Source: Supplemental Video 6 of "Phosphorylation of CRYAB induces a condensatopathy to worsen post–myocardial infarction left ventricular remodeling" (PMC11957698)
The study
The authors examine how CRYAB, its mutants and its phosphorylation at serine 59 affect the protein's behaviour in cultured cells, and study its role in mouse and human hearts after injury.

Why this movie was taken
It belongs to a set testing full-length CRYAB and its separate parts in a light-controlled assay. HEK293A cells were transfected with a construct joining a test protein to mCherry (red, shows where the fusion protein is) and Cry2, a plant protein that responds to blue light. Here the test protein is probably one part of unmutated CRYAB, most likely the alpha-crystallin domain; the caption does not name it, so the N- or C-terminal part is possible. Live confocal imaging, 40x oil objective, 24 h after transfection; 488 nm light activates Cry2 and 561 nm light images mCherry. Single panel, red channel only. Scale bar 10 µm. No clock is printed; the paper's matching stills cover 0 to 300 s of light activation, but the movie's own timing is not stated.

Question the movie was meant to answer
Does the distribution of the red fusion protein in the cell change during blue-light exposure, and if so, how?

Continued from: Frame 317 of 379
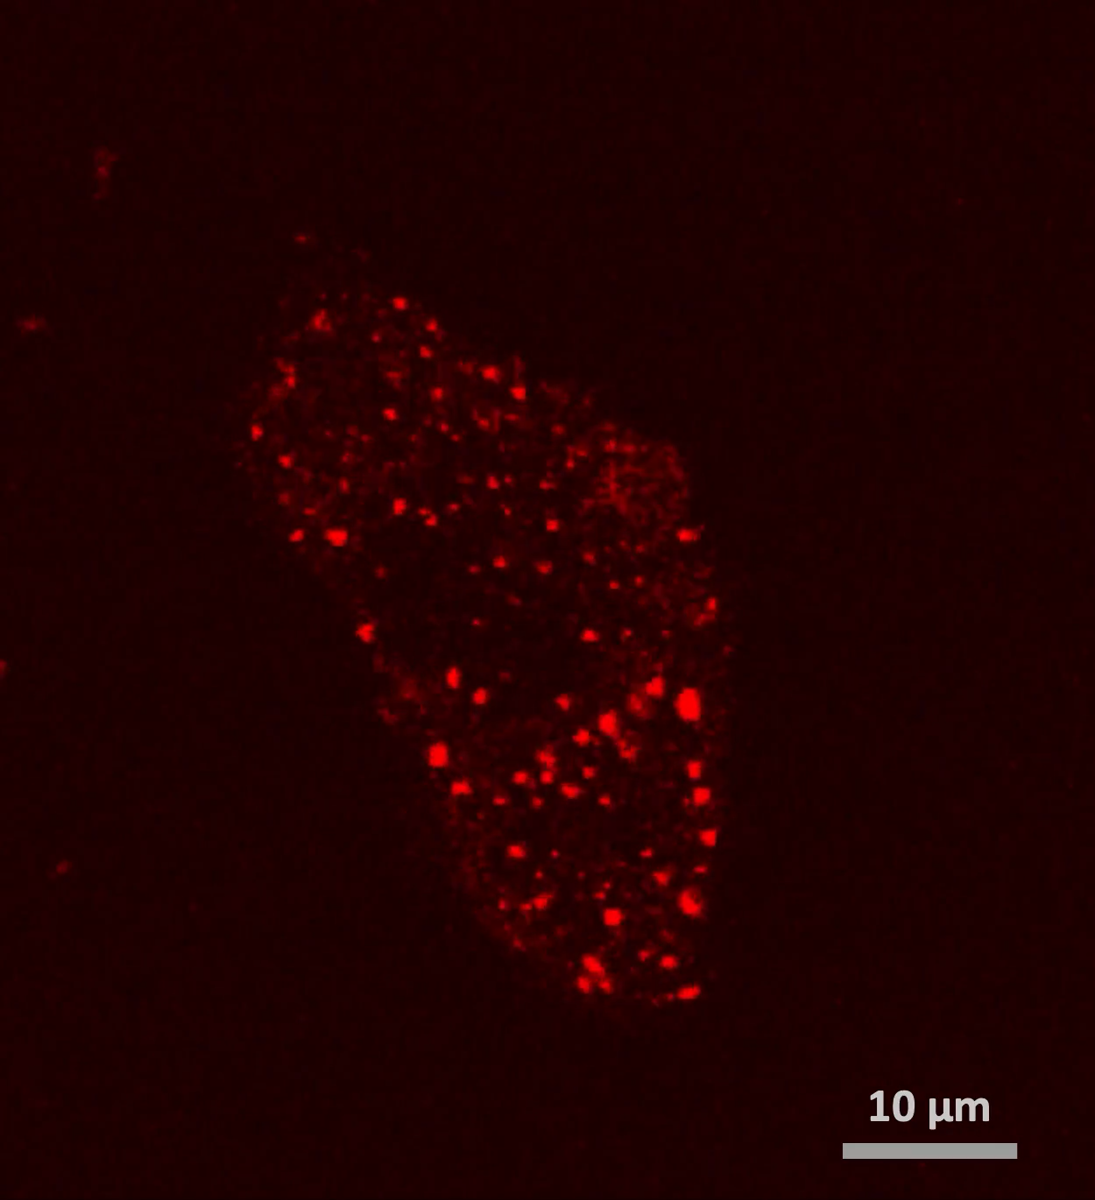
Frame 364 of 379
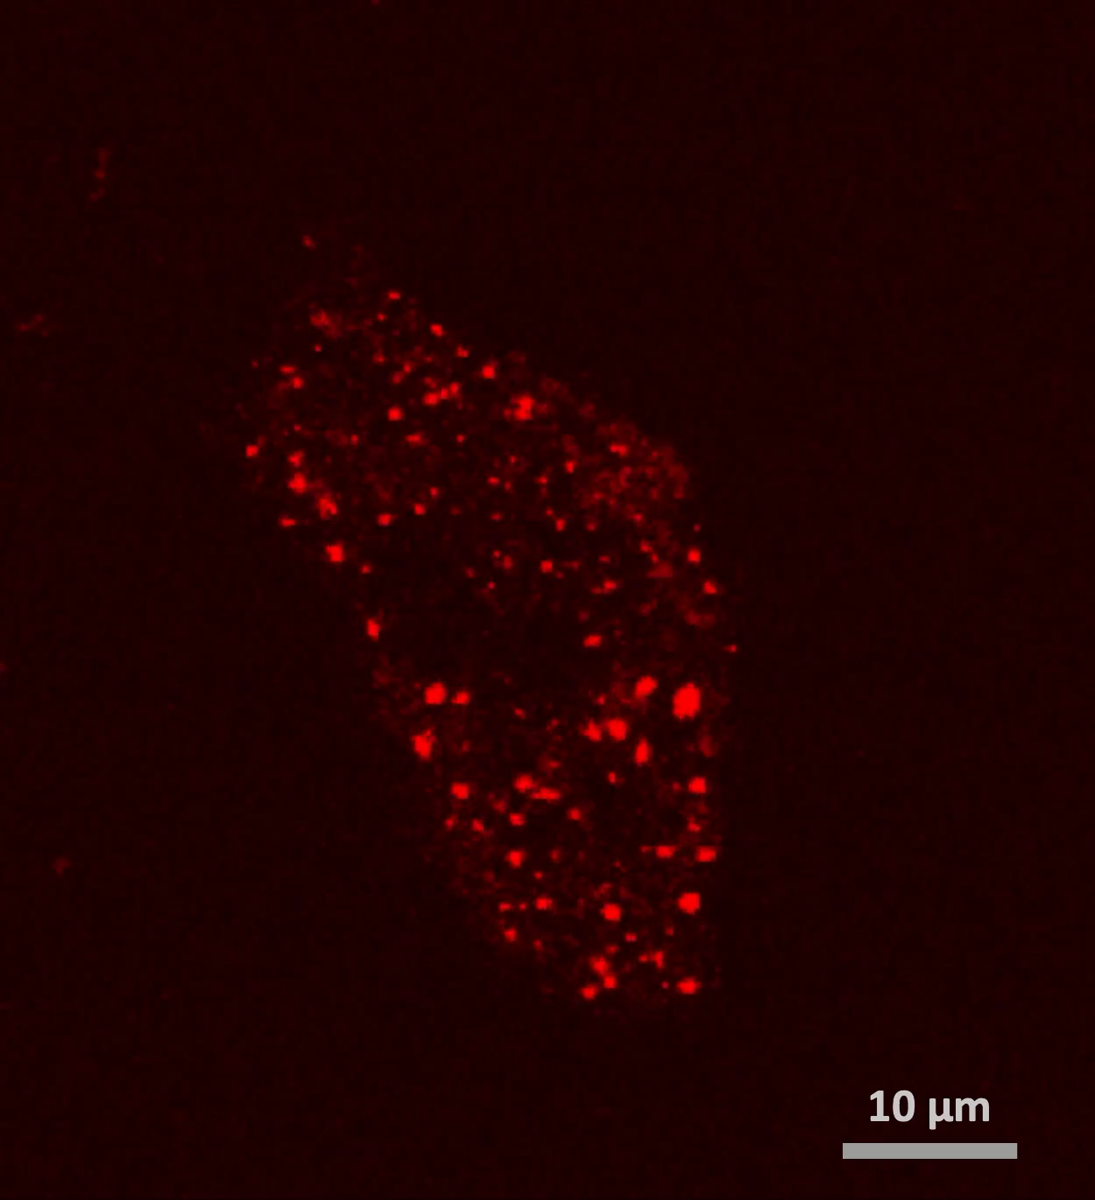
The fusion protein's foci keep docking and separating, with some further coarsening but no wholesale merging. By the nuclear border on the opposite side from the largest focus, two foci come together from frame 333, stay in contact to about 356, then lie 1.6 µm apart at 364, one now clearly larger. Even prolonged contact can thus end in separation, so deformable but slow-to-fuse material or resistant surfaces remain likely; the size change could mean transfer, nearby recruitment or focal movement.

Along the nearby edge, two foci about 1.6 µm apart at 317 become one by 348, which stays single. Fusion is possible, but one partner had already dimmed, so it may have left the plane. The newer large focus toward the far corner persists and looks rounder, supporting a lasting condensate.

The largest focus broadens at contacts and ends at about 1.7 by 2.1 µm, little changed overall. Beyond the nucleus, brighter clumps gather near the edges, while the hazy patch persists and conversion stays incomplete.

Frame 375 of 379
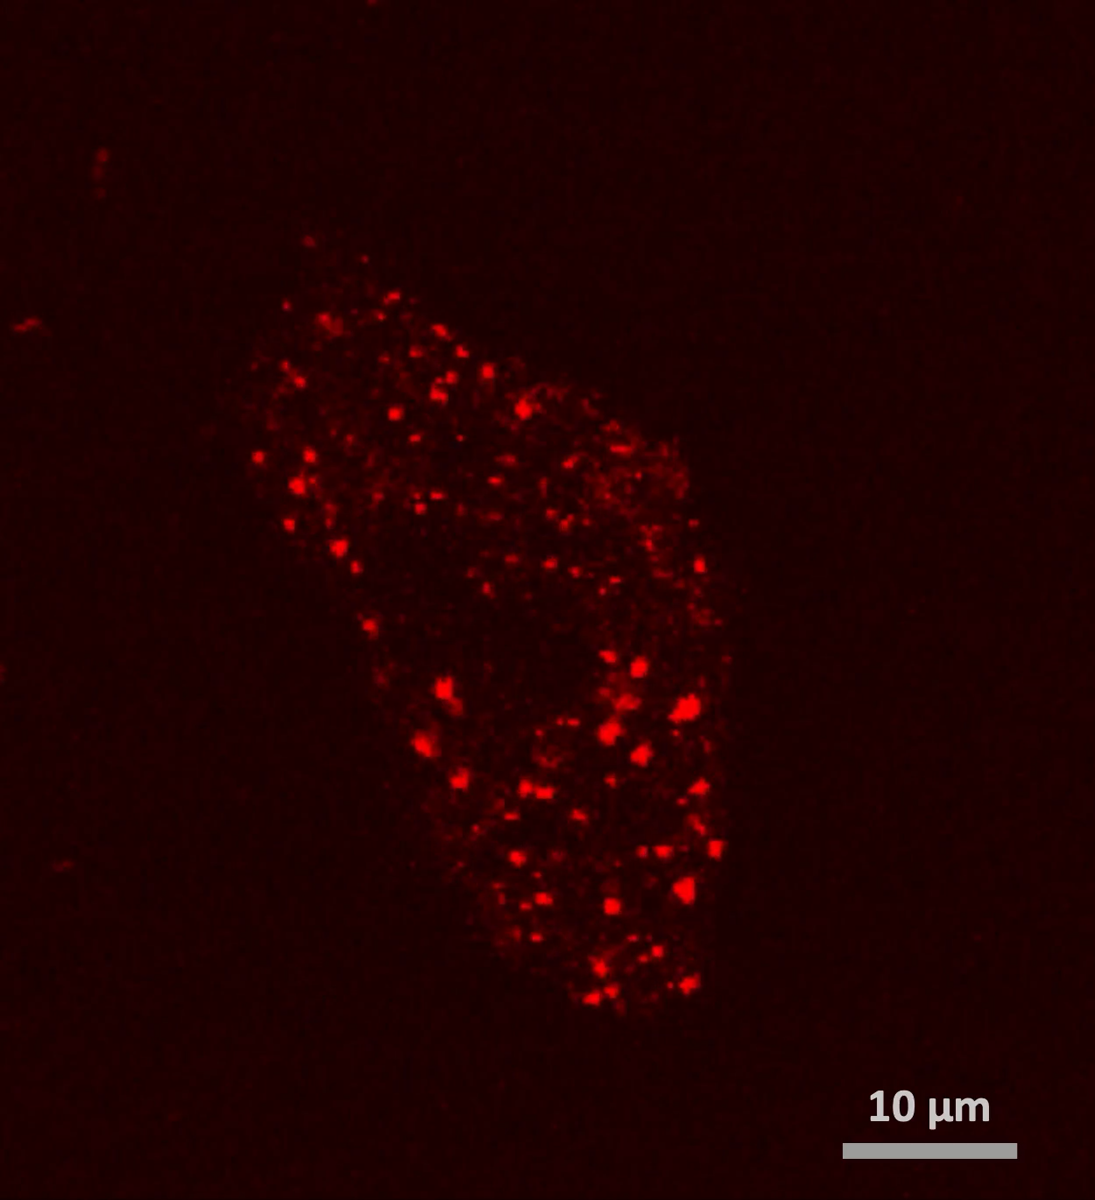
The fusion protein's foci still dock without committing to fusion, across what are probably two fresh scans. Beside the largest focus, near the nuclear border, several foci crowd into one irregular body nearly 3 µm long by frame 368. By 371 it has loosened into a compact focus with fainter neighbours, and nothing rounds up into a larger product. That again fits viscous material or surfaces that resist coalescence, though overlap at different depths remains possible.

On the opposite nuclear border, the larger of the two recently parted foci shrinks by 368, then brightens again by 371 with a dim lobe attached. Such quick reversal points to focal movement, so the size difference I noted at 364 is poor evidence for transfer or growth.

The largest focus becomes oblique without net growth, and the newer large focus toward the far corner persists. Many small foci and the hazy patch remain beyond the nucleus, whose interior stays poor in foci. Late in the movie, the protein is therefore largely redistributed into separate cytoplasmic foci, without a Cry2-alone comparison to show the CRYAB part's contribution.

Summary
CRYAB is a small heat-shock protein that, in other work, assembles dimers into exchanging oligomers (PMC3638394). Blue light makes Cry2 self-associate, raising the fusion's valency so that weak CRYAB contacts could promote condensation. Frame numbers serve as times, because the movie's timing is unstated; its 379 frames hold about 73 separate scans, most shown for 4–7 frames.

At frame 1 the fusion protein is mostly dispersed through the cytoplasm and weaker in the probable nucleus, with a few pre-existing foci. By frame 50 about a dozen foci stand out, mainly on one side of the nucleus. By 144 the opposite cytoplasm also holds many small foci. Conversion then continues more slowly: in the focus-rich cytoplasm the share of mCherry held in foci rises from about 19% at 50 to 33% at 144 and levels off near 45% from about 280, while beyond the nucleus it climbs from about 4 to 30%. Beyond the nucleus, between frames 50 and 274, the dispersed pool falls by about 30% while total mCherry falls by only about 6%, so recruitment, not bleaching, thins it. Meanwhile foci move, meet and part. Possible coalescence occurs at the far cell corner (185–189), but most contacts come undone. By 375 many separate foci persist, the largest little changed in size, and some protein remains dispersed.

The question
Yes: the fusion protein's distribution changes from mostly dispersed to many discrete cytoplasmic foci. Frames 1, 50 and 144 show the conversion, and 169–375 show it continuing, then levelling off. The movie answers this clearly for one cell, assuming illumination runs throughout.

It answers the mechanism only partly. It has no dark period, light onset is unmarked, some foci precede the rise, and the fragment is not identified. Companion movies help: in Supplemental Videos 1 and 7 the share in foci does not rise, while in Videos 2 and 5 foci appear in initially diffuse cells. The assay therefore does not cluster every fusion. The set includes a Cry2-only control, but which video it is was not stated in the material available. Elsewhere, Cry2-mCherry alone stayed largely diffuse in HEK293T cells (PMC13604679). Together these make a contribution from the CRYAB part likely, though expression levels are unmatched. Rounded foci suit liquid-like condensates, but focal movement and sparse scans leave fluidity unproven.

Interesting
1. Foci often touch and separate (223–231, 241–251, 270–306, 333–364); one edge focus even changes partner. This could mean viscous material or surfaces resisting coalescence, perhaps because chaperone or client proteins coat them. I am moderately sure of the separations, less of true contact: the largest focus itself leaves the focal plane at frames 13–24 and returns. Fast z-stacks would test contact, and FRAP and 1,6-hexanediol would probe exchange and material state, though neither alone proves liquidity.

2. Two foci in the lower cytoplasm stay almost in place, one from about frame 13 and the other from about frame 97, each within roughly 0.6 µm for most of the movie, while several others wander by more than 1 µm. They may be tethered to cytoskeleton or organelles, or sit in stiffer cytoplasm. Both are present in every scan, so I am fairly sure they are the same bodies. Tracking with cytoskeletal and organelle markers, then depolymerising microtubules or actin, would test this.

3. Cytoplasm beyond the nucleus forms foci later, and it starts with about 30% less fusion protein than the focus-rich side, so lower concentration may explain the delay. One patch near its edge does not fit: it starts with as much signal as the focus-rich cytoplasm, yet stays hazy and ends at over twice the surrounding dispersed level. A structure that holds the protein, thicker cytoplasm or a mesh of unresolved clusters could explain it; I am fairly sure of the observation, not the cause. Super-resolution or volumetric imaging with ER, Golgi and actin markers, and local FRAP, would separate these.

